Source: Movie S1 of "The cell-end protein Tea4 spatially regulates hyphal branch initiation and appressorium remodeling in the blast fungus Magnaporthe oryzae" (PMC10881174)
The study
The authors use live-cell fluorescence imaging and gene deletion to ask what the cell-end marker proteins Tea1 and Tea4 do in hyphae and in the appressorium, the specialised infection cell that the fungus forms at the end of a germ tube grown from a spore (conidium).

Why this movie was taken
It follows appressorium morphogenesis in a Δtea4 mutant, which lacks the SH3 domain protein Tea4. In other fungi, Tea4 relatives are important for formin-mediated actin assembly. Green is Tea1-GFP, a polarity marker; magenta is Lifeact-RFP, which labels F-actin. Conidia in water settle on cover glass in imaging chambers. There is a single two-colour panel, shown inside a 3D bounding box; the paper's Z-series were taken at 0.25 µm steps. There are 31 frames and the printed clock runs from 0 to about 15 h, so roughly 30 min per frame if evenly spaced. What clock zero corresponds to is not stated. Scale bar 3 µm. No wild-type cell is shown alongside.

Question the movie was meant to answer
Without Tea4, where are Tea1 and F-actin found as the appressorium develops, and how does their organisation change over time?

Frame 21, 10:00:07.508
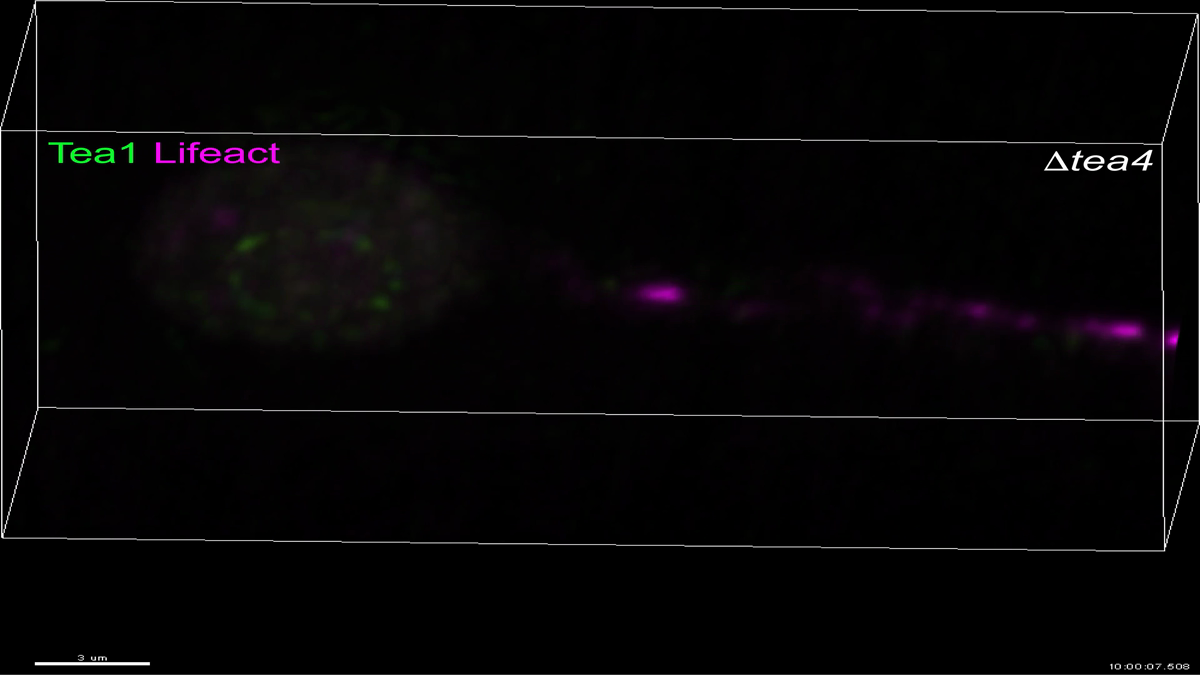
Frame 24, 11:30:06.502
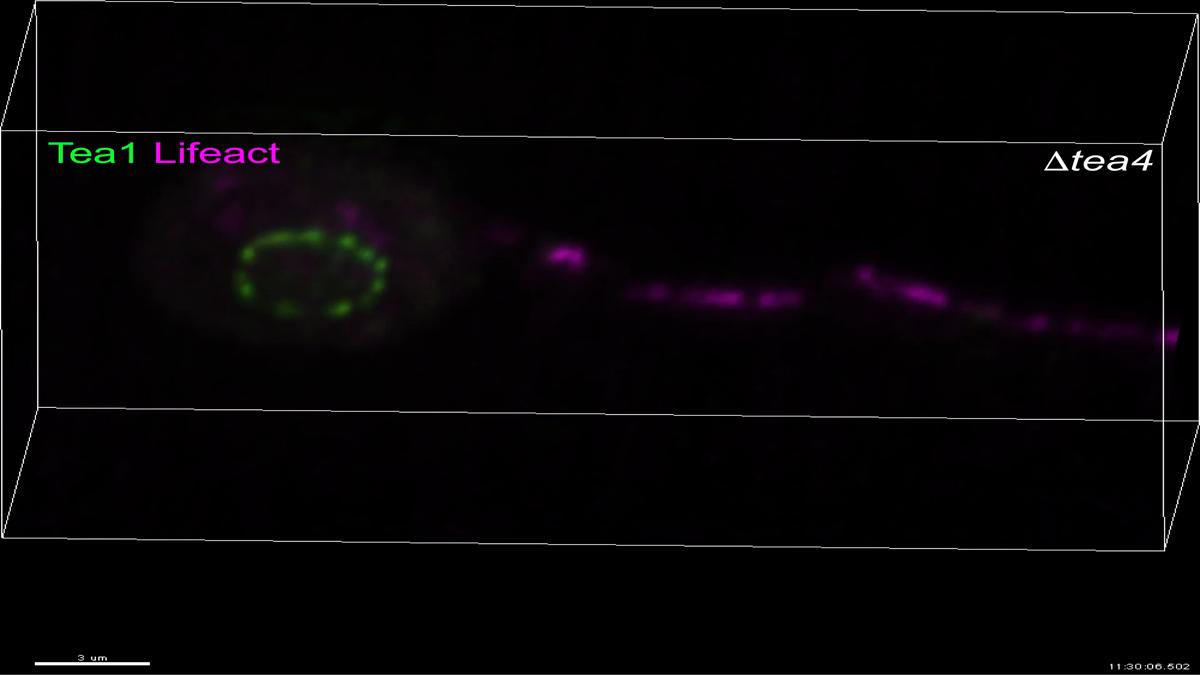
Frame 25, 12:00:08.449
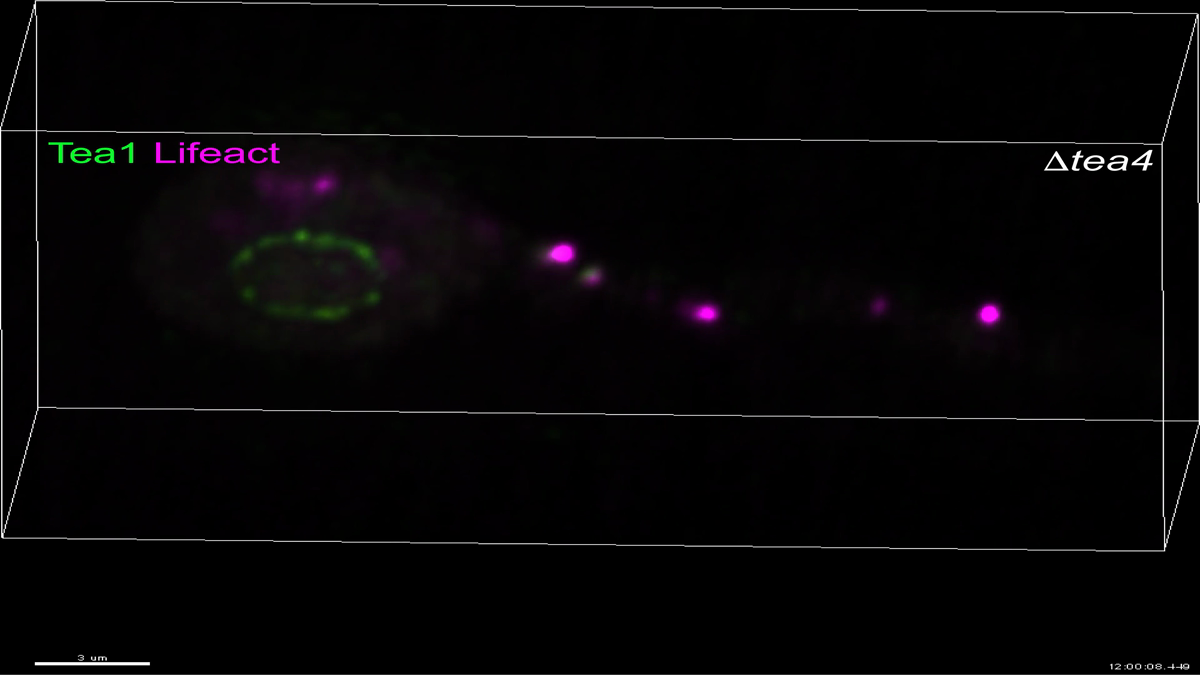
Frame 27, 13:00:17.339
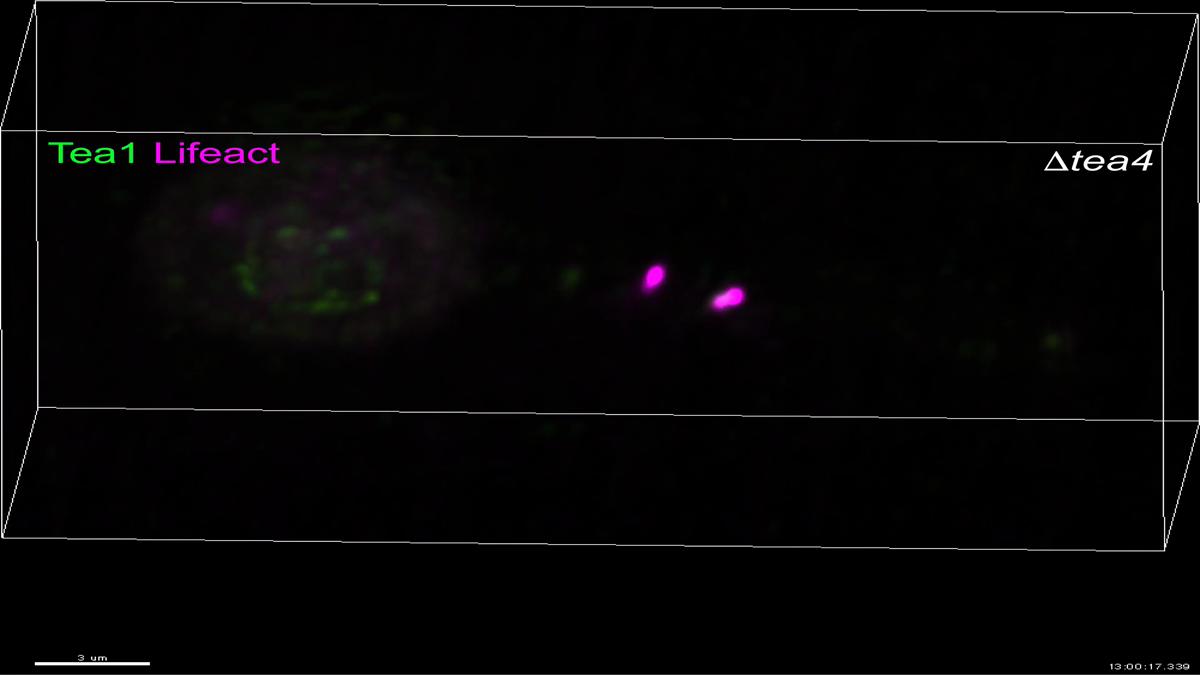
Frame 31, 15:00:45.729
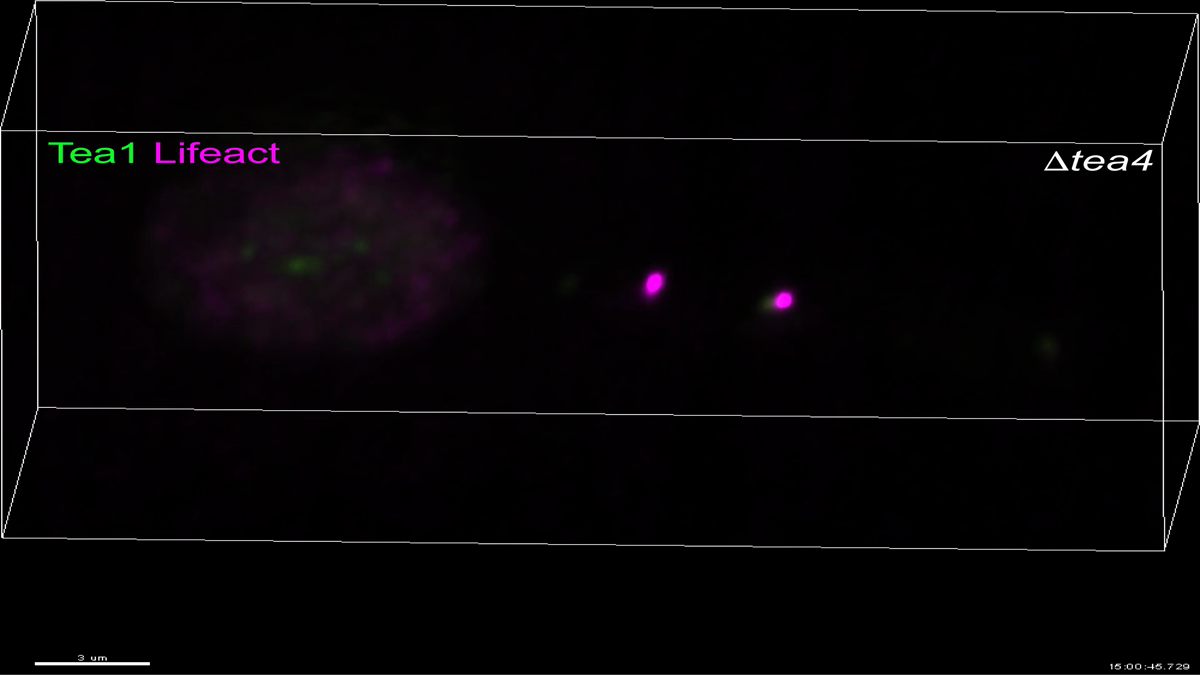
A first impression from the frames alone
A Tea1 spot stays near the middle of the former ring after it breaks up. As the ring disappears, Tea1-GFP does not simply fade. A small brighter spot lies close to the former ring centre at 14:00, 14:30 and 15:00, shifting only a few tenths of a micrometre. Random dispersal would not favour this place in three successive frames. From established knowledge, the penetration peg emerges through the pore, so a ring-to-centre transition of a polarity marker could be a step toward choosing the peg site. That would mean Tea1 can reach this stage without Tea4, even though Lifeact does not concentrate with it by 15:00. The signal is weak and no peg is visible, so this is a hypothesis.

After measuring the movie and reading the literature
Leftover Tea1 spot inside a dissolving ring
In the one tea4-mutant infection cell filmed, the Tea1 ring fades and a few spots remain inside its former outline, the brightest one off-centre for the last three frames, which fits leftover Tea1 better than a chosen site for the penetration peg, although no peg test was possible.

Tests that would decide this cannot be run: no peg forms in view, there is no depth information, no untagged control, and neither other movie contains an appressorium. Everything below is 1 of 1 cell.

The infection cell must restart directed growth at its base, so a polarity protein moving from a ring to its centre would matter. The first reader proposed this for Tea1 in a tea4 mutant. The spot is real, but the reading is not supported.

The Tea1 ring first shrinks, then breaks up in frames 26-27. In frame 28 the strongest spot is still on the old rim. In 3 of 31 frames, 29 to 31, the strongest spot lies inside, at 24-30 times background scatter; in 0 of the 19 preceding frames did that happen. It has no Lifeact counterpart.

It is not central. It sits 0.54-0.80 um from the centre of a 1.8 um ring, or 0.35-0.90 um if other plausible centres are used. It is one of 8-10 detected spots. Most tellingly, the interior does not clearly gain Tea1: its excess is 10-11 grey levels before break-up and 10-14 after, while the rim falls from 36 to 7-9. The spot stands out mainly because the rim fades. Its stability is ordinary, since rim nodes earlier moved even less, and one persistent spot would land this far in about one time in five by chance.

Some measurements go against calling it a mere remnant: it is strongest in three of three frames, it brightens in the last, and no spot in frame 28 clearly precedes it. These keep a small chance, about 5%, for a real focus. It could also lie slightly above the base.

The paper shows similar material. In Figure 2G a tea4-mutant appressorium has Tea1 clumps through the interior, and the average of 22 such cells at 48 h is still two-peaked. Wild-type Tea1 fills the interior as its ring contracts. The authors' drawing keeps Tea1 as a ring even while the peg emerges. A review places Tea1 at the pore of wild-type cells. I found no mention of this exact spot.

My conclusion is leftover Tea1 in a disordered ring, about 70% likely; why the ring fades is untested. Short-interval optical sections of many cells, with septin and membrane markers, would test it.

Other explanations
1. Peg-site selection by Tea1 without Tea4 (about 5%). The needed tests (peg emergence, Z position, more cells, wild type on the same timing) cannot be run here. For: interior spot for 1 h, brightest in frame 31. Against: 0.35-0.90 um off-centre, other spots, no net interior gain, no Lifeact, cover glass rather than plant, mutant largely non-pathogenic, mean Tea1 profile of 22 delta-tea4 appressoria at 48 hpi still two-peaked with a central dip.
2. Spot above the base, in cytoplasm or an organelle (about 15%). The upward screen offset could equal about 0.3-0.5 um of height (my geometry), one or two Z steps; not resolvable in this single tilted rendering.
3. Green-only autofluorescent granule (about 5%). Lifeact bleed-through is rejected, but there is no untagged control.
4. Failing or photodamaged cell as the main cause (about 5%). For: Tea1 falls. Against: stable outline, Lifeact rising slightly in frames 30-31.

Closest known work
Nearest: PMC10881174 (source, opened). Same: Tea1-GFP in delta-tea4 appressoria, interior clumps in Fig. 2G. Left as new: only the timing in one cell, namely that after the rim fades one off-centre spot is the strongest for three frames.
PMC11808454 (opened at matching passages): says the septin ring acts as a barrier for Tea1 and marks where the peg emerges, and shows Tea1-GFP at the pore at 24 hpi. Differs: wild type, no ring loss.
PMC6325701 (opened at matching passages): delta-smo1 disperses the Lifeact and Gelsolin pore network. Differs: no Tea1 match.
PMC5542705 (opened at matching passages): Nox proteins and septin/gelsolin rings. Differs: other mutant, no Tea1 in the passages.
PMC8659611: opened, no match. PMC4682301 (exocyst ring): not available. Dulal 2021, Dagdas 2012, Patkar 2010, Qu 2022: not opened, known only through citations.

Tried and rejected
Lifeact bleed-through: rejected. Duplicate frames: rejected. Noise: rejected; the same detector finds ring nodes in frames 22-27. Gross drift: outline centre stays within a few pixels in frames 27-31, though the mask is cut at y=212. Ring centre choice: shifts the offset from 0.54-0.80 to 0.35-0.90 um, the spot remaining off-centre. Inward transfer of Tea1: interior excess did not rise clearly, so both the reader's ring-to-centre transition and my own interior-filling wording for this cell were dropped or narrowed. Limits: the fixed frame 24-27 ellipse is smaller than the ring in earlier frames, so interior/rim values before frame 22 are not comparable; ellipse fits fail in frames 28-31; video grey levels are rendered and not calibrated.

